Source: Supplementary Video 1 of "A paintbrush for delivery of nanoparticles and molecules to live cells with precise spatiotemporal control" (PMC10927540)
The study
The authors build a "brush" (μkiss) from two glass micropipettes held side by side. One injects reagent and the other sucks it back in, so that a tiny envelope of flowing liquid can be brought to a chosen place on a living cell. They test it with small molecules and particles.

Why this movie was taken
It is the live-cell example of "punctual" labelling, in which the flow is applied for about one imaging frame (0.7 s) through openings of 1 µm inner diameter. The cell is a COS-7 cell at room temperature. The reagent is cholera toxin subunit B tagged with Alexa Fluor 488 (CTxB-AF488), which binds the membrane lipid GM1. Single panel, two overlaid channels: grayscale is confocal iSCAT (label-free scattered light); the colour, called purple in the caption, is CTxB-AF488 fluorescence, and appears to run from purple to orange-yellow as it gets brighter. The printed clock runs from 0 to 20 s over 8 frames. Scale bar 2 µm. The paper does not identify the bright spot at the right edge.

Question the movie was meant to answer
Where is CTxB-AF488 signal seen on the membrane around a brief local delivery, and does its distribution change over time?

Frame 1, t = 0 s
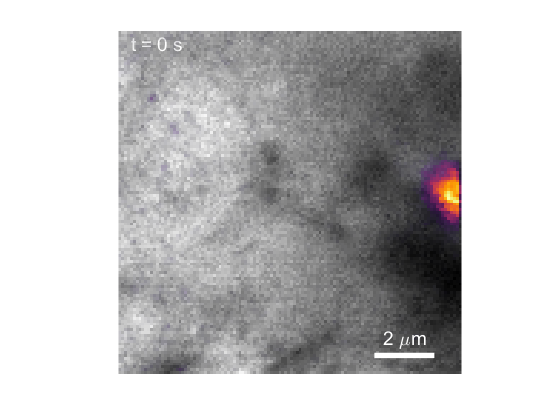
The COS-7 cell presents a fluid plasma membrane whose outer leaflet carries GM1, a ganglioside with a sugar headgroup that cholera toxin B recognises. CTxB is a pentamer with five GM1-binding sites, so it holds on tightly and can gather several lipids at once. In earlier work on COS-7 cells, CTxB bound to the surface diffuses far more slowly than a lipid dye, and much of it is still on the plasma membrane 30 minutes later while some is endocytosed [PMC3325267], so a 20 s record should mainly report binding and lateral movement. The experiment asks whether a roughly 0.7 s touch of CTxB-AF488 labels only the membrane beneath the flow, and whether that label then stays, spreads or fades.

At clock zero no part of the open cell surface carries a labelled patch. The toxin channel shows only a weak speckle, stronger over the part of the cell away from the bright spot, which could be autofluorescence, stray toxin or noise; a similar weak signal lies over the cell body before delivery in the companion record of extended brushing. Label-free scattering shows mottled and linear structures, probably organelles and cytoskeletal bundles or membrane folds near the focal plane, though iSCAT alone cannot name them. The one strong CTxB signal is a compact spot, over 1 µm across, cut off by the field border and next to a dark scattering region. In the companion record, toxin clings to the pipette tips, which throw dark shadows, so reagent at a pipette tip is a real possibility here, along with a previously labelled patch or an aggregate.

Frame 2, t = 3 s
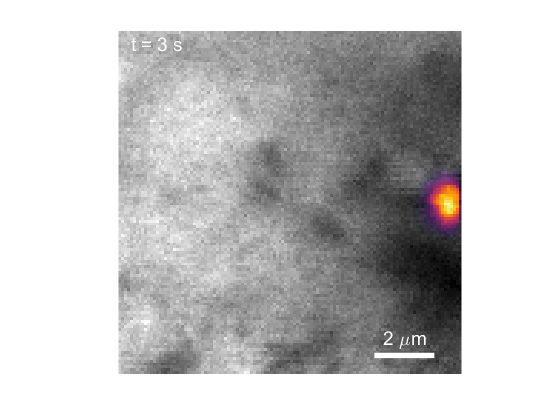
The COS-7 membrane in view still shows no new CTxB-AF488 patch at 3 s, so delivery onto the open surface is not yet visible. The weak speckle seen at zero is lower, but each image is displayed relative to its own brightest point, so this may only mean that the border spot became brighter, and it says little about loose toxin.

The bright CTxB source stays compact and is rounder, and it lies 0.3 to 0.4 µm from where it was, while the scattering structures of the cell and the dark region beside the spot have not shifted with it. The spot is therefore probably not fixed to the membrane in view; toxin on a pipette tip being positioned, or a loose aggregate, would fit, although the field border cuts it off and a focus change could mimic part of the shift. In COS-7 cells at 37 °C, CTxB-GM1 diffuses at about 0.17 µm²/s [PMC3325267], enough to carry free complexes roughly 1.4 µm in 3 s. A freely mobile membrane patch should have softened, so the lack of spreading also argues for toxin held together or replenished rather than ordinary mobile label.

Meanwhile a few scattering structures change outline by a fraction of a micrometre, probably through organelle movement or slight focus drift.

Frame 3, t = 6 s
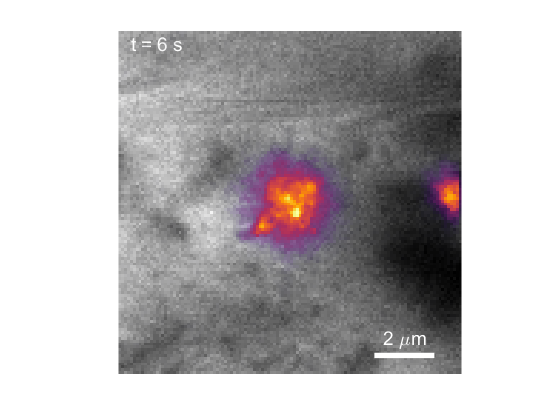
CTxB-AF488 has now reached the open COS-7 membrane, most likely binding GM1 where the brush acted between 3 and 6 s. The label is brightest at one centre and falls off smoothly, with a width at half-maximum of about 2.2 µm and traces out to about 2.5 µm from the centre, while the surface beyond stays dark, so delivery was local. The central part holds several brighter puncta and a short pointed extension. Smooth flowing reagent would hardly look so uneven; toxin on folded membrane, or clustered by its five binding sites, could. The fainter surround could be lateral diffusion, the edge of the flow or out-of-focus reagent, and one frame cannot separate these or prove binding.

The older spot persists about 5 µm away with no labelled bridge, so the patch did not spread from it. It looks weaker only against the new patch, which is now the brightest thing in view and sets the display scale. It has returned to its position at 0 s, a back-and-forth movement around delivery that keeps toxin on a pipette tip among the likely readings. The scattering pattern changes across the field, probably through a focus shift or slight cell deformation as the brush acted.

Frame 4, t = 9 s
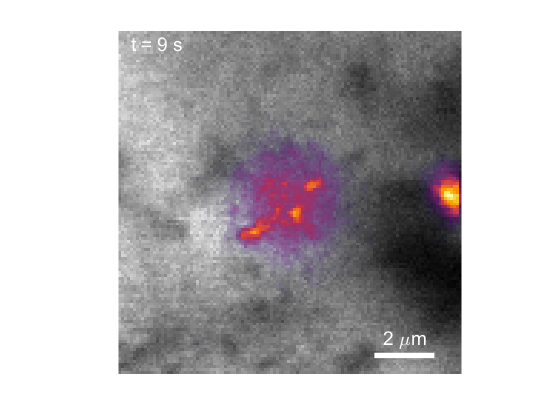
The COS-7 membrane now holds CTxB-AF488 that is probably bound to GM1 and spreading sideways from where it landed. Unbound toxin would diffuse or be sucked away well within 3 s, yet the patch remains. Its centre has dropped to roughly half its brightness relative to the older spot, while its width has grown by about a third and the radius holding 80% of the label has gone from about 1.6 to 2.2 µm. The total label, relative to the older spot, has hardly changed, so mobile complexes diluting into surrounding membrane explain most of the dimming, with little need for loss of free reagent, unbinding or bleaching. The rate of widening corresponds to about 0.12 µm²/s, close to the 0.17 ± 0.12 µm²/s measured for CTxB in COS-7 cells at 37 °C [PMC3325267]. Defocus is a weaker explanation because the puncta stay sharp.

Not all the toxin moves. Two puncta keep their positions, probably clusters or membrane folds, while another has blended into the fading core. The pointed extension is now a bright streak about 1 µm long, with a fainter tail to the core and its brighter part farther out, suggesting toxin retained on or spreading along a ridge or thin protrusion. The streaked scattering at 6 s has cleared, so a passing disturbance from the brush is a plausible cause.

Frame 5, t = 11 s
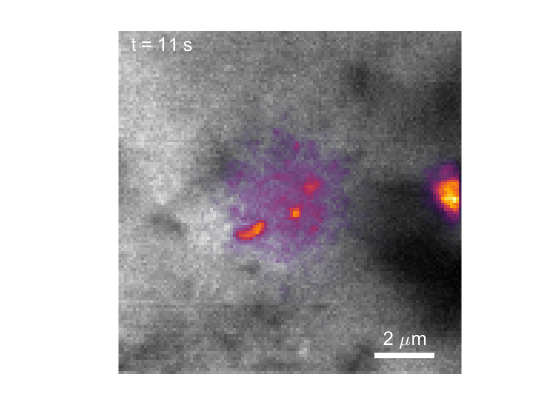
The GM1-bound CTxB is separating into a mobile pool that keeps spreading and thinning and a small pool that stays put. The diffuse label has dimmed again and turned grainy, and it reaches farther: the radius holding 80% of it has gone from about 2.2 to 2.5 µm. The brighter part of the patch seems to stand still only because the outer label is too dilute to show strongly. Lateral diffusion does both things at once. CTxB typically takes far longer than seconds to leave the surface: in COS-7 cells much of it is still on the plasma membrane after 30 minutes [PMC3325267], so unbinding is a weaker explanation. The older spot cannot rule out bleaching, because it now sets the brightness scale of each image, but fading alone would not widen the patch.

The central punctum holds its position and stands out from its surroundings about as strongly as before, so much of its apparent dimming is loss of the haze beneath it. Its neighbour has weakened and may be losing toxin to the surrounding membrane or drifting out of focus. The streak remains bright and about 1 µm long, but has lost its link to the core and hardly advanced. This weakens the idea of toxin spreading along a ridge. Retention on a fold, thin protrusion or elongated cluster fits better; a toxin-induced membrane tubule is possible but unproven.

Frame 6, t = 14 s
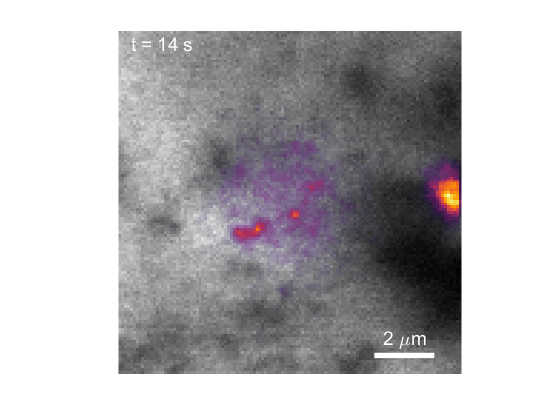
The CTxB–GM1 pool is still spreading at a steady rate, so its centre thins more slowly than just after delivery. The diffuse label is fainter and patchier but wider, with 80% of it now inside about 2.8 µm of the centre compared with 2.5 µm at 11 s. Lateral diffusion predicts both parts: the spread area grows evenly with time, while each further step dilutes an already broad patch by a smaller fraction.

The central punctum stays in place and remains a sharp peak, though it sits on a dimmer background. Its neighbour is weaker but still clearly above the haze, and the streak is dimmer, with one small bright point left towards its inner end. The streak is still about 1 µm long, so it remains anchored rather than growing, which gives no support to an extending tubule. Toxin probably escapes slowly from the streak and the neighbour, though slight defocus or some bleaching could contribute. The scattering pattern is almost unchanged since 11 s, so a large focus shift is unlikely. A tiny faint spot beyond the bright part of the patch, present since 11 s, may be a small separate cluster.

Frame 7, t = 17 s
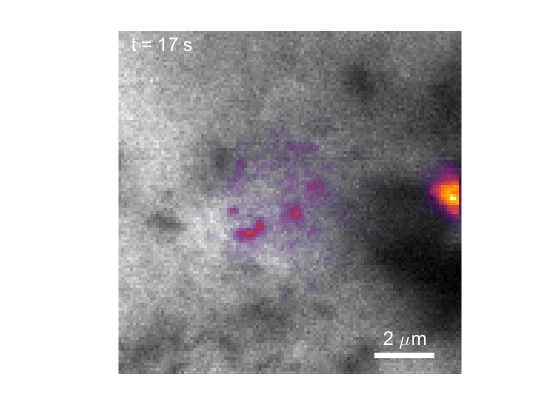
The mobile CTxB–GM1 pool keeps widening and is now faint everywhere, yet it still holds most of the toxin on the membrane. The haze has broken into weak patches and its central part has dimmed again, while 80% of the label now lies within about 3.0 µm of the centre, compared with 2.8 µm at 14 s. The streak and the two puncta catch the eye because they are concentrated, but together they carry only about 7% of the signal in the patch. Continued lateral diffusion explains this; some bleaching or unbinding may add to it, since the total relative to the older spot has slipped by roughly a quarter since 6 s.

The retained toxin is not frozen. The central punctum keeps its place but its peak is dimmer and it looks broader, through slight defocus, noise or local loosening of a cluster. The streak stays about 1 µm long, and its brightest point now lies nearer the middle, perhaps only noise. A small punctum stands out roughly 0.8 µm from the streak's outer end. A weaker bump already lay at the same place at 9 to 14 s, so this is more likely a small fixed cluster becoming visible as the haze thins, or noise, than toxin that budded or was internalised.

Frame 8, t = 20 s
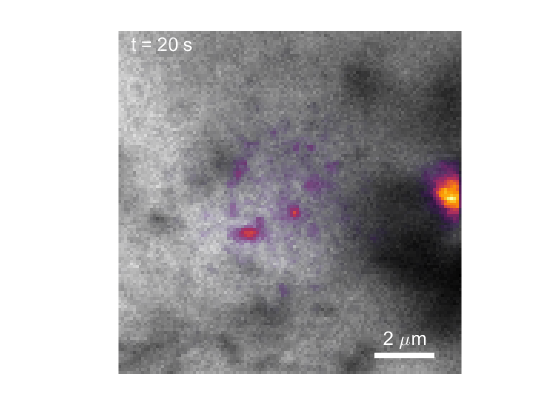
The CTxB–GM1 left on the COS-7 membrane is still mainly a broad, very dilute mobile pool, with a few anchored structures standing out from it. The streak and puncta carry about 7% of the signal, and the rest is haze that has spread until its half-maximum width is about 5 µm, compared with 2.2 µm at 6 s. The spread area has grown evenly over these 14 s, at about 0.12 µm²/s, within the 0.17 ± 0.12 µm²/s reported for CTxB in COS-7 cells at 37 °C [PMC3325267]. At that rate a free complex would travel about 2.6 µm. The centre of the haze has fallen about sixfold relative to the older spot but the total by only about a fifth to a third, so dilution explains most of the fading; bleaching, unbinding or label too dilute to detect could account for the rest.

The streak stays in place, but its signal has gathered into its middle while its inner end has dimmed. Toxin may be concentrating within a fold or cluster, or the structure may be tilting slightly in focus. The central punctum is compact again with a slightly brighter peak, so focus or noise explains its broader look at 17 s better than loosening. The small punctum near the streak has faded to a smudge, giving no support for budding or uptake. Brief delivery therefore labelled locally, and most of that label spread sideways within seconds.

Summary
The COS-7 plasma membrane is a fluid sheet in which GM1 lipids can move sideways. CTxB binds up to five GM1s, so toxin can travel slowly with lipid or be held in clusters and folds. At 0 and 3 s the open membrane carried no clear label, although a compact bright CTxB spot already sat at the field border. By 6 s a patch had appeared, brightest at one centre and about 2.2 µm wide at half-maximum. From 6 to 20 s its diffuse label widened steadily to about 5 µm at half-maximum, while its centre fell about sixfold relative to the older spot. A central punctum and a streak about 1 µm long stayed in place. The spread area grew evenly with time, at about 0.12 µm²/s, within the 0.17 ± 0.12 µm²/s measured for CTxB in COS-7 cells at 37 °C [PMC3325267]. The best reading is a mobile pool diffusing into unlabelled membrane plus a small retained pool holding about 7 to 9% of the signal. Total label relative to the older spot fell by only about a fifth to a third, which bleaching, unbinding or label too dilute to detect could explain. Each image is displayed relative to its own brightest point, so absolute brightness, including that of the older spot, cannot be followed.

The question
The movie answers most of it. Where: CTxB-AF488 appeared on a local patch between 3 and 6 s, with no detectable signal linking it to the older spot about 5 µm away. Change: the distribution clearly altered, from a bright patch at 6 s to a broad, faint haze with a few puncta and a streak at 20 s. Why: the steady outward spread, with most of the label conserved, strongly supports lateral diffusion. Fading alone would not widen the patch, and strong defocus is unlikely because the puncta stayed sharp and the scattering pattern held still from 9 to 20 s. What remains uncertain is how much label was lost, the exact moment of contact, which falls between frames, and whether one brief delivery on one cell is typical.

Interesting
First, the streak and central punctum hold CTxB while the surrounding label thins. The central punctum stands out from its surroundings nearly as strongly at 20 s as at 9 s, so much of its apparent dimming is loss of the haze beneath it; the streak loses some toxin. They could be folds, thin protrusions, invaginations or toxin clusters. I am fairly sure of retention, unsure of structure. Electron microscopy of the same cell, or a general membrane dye with a monovalent GM1 binder, would separate extra membrane from crosslinking.

Second, faint spots recur at similar positions from about 9 to 20 s, including one about 3 µm from the patch centre. Mobile complexes may be captured at fixed sites. Actin-linked barriers are a good candidate, since disrupting actin speeds CTxB in COS-7 cells, whereas losing caveolae did not change its diffusion in fibroblasts [PMC3325267]. My confidence is low because the signal nears noise. Single-particle tracking with an actin marker, and actin disruption, would test this.

Third, the older spot stays compact for 20 s while the patch disperses, and around delivery it moves 0.3 to 0.4 µm and back without the dark region beside it. In the companion record of extended brushing, toxin clings to the pipette tips, which throw similar dark shadows, so toxin on a pipette tip is plausible; a loose aggregate is also possible. Confidence is low to moderate. A wider field and z-stack would locate it, and photobleaching part of it would test exchange.

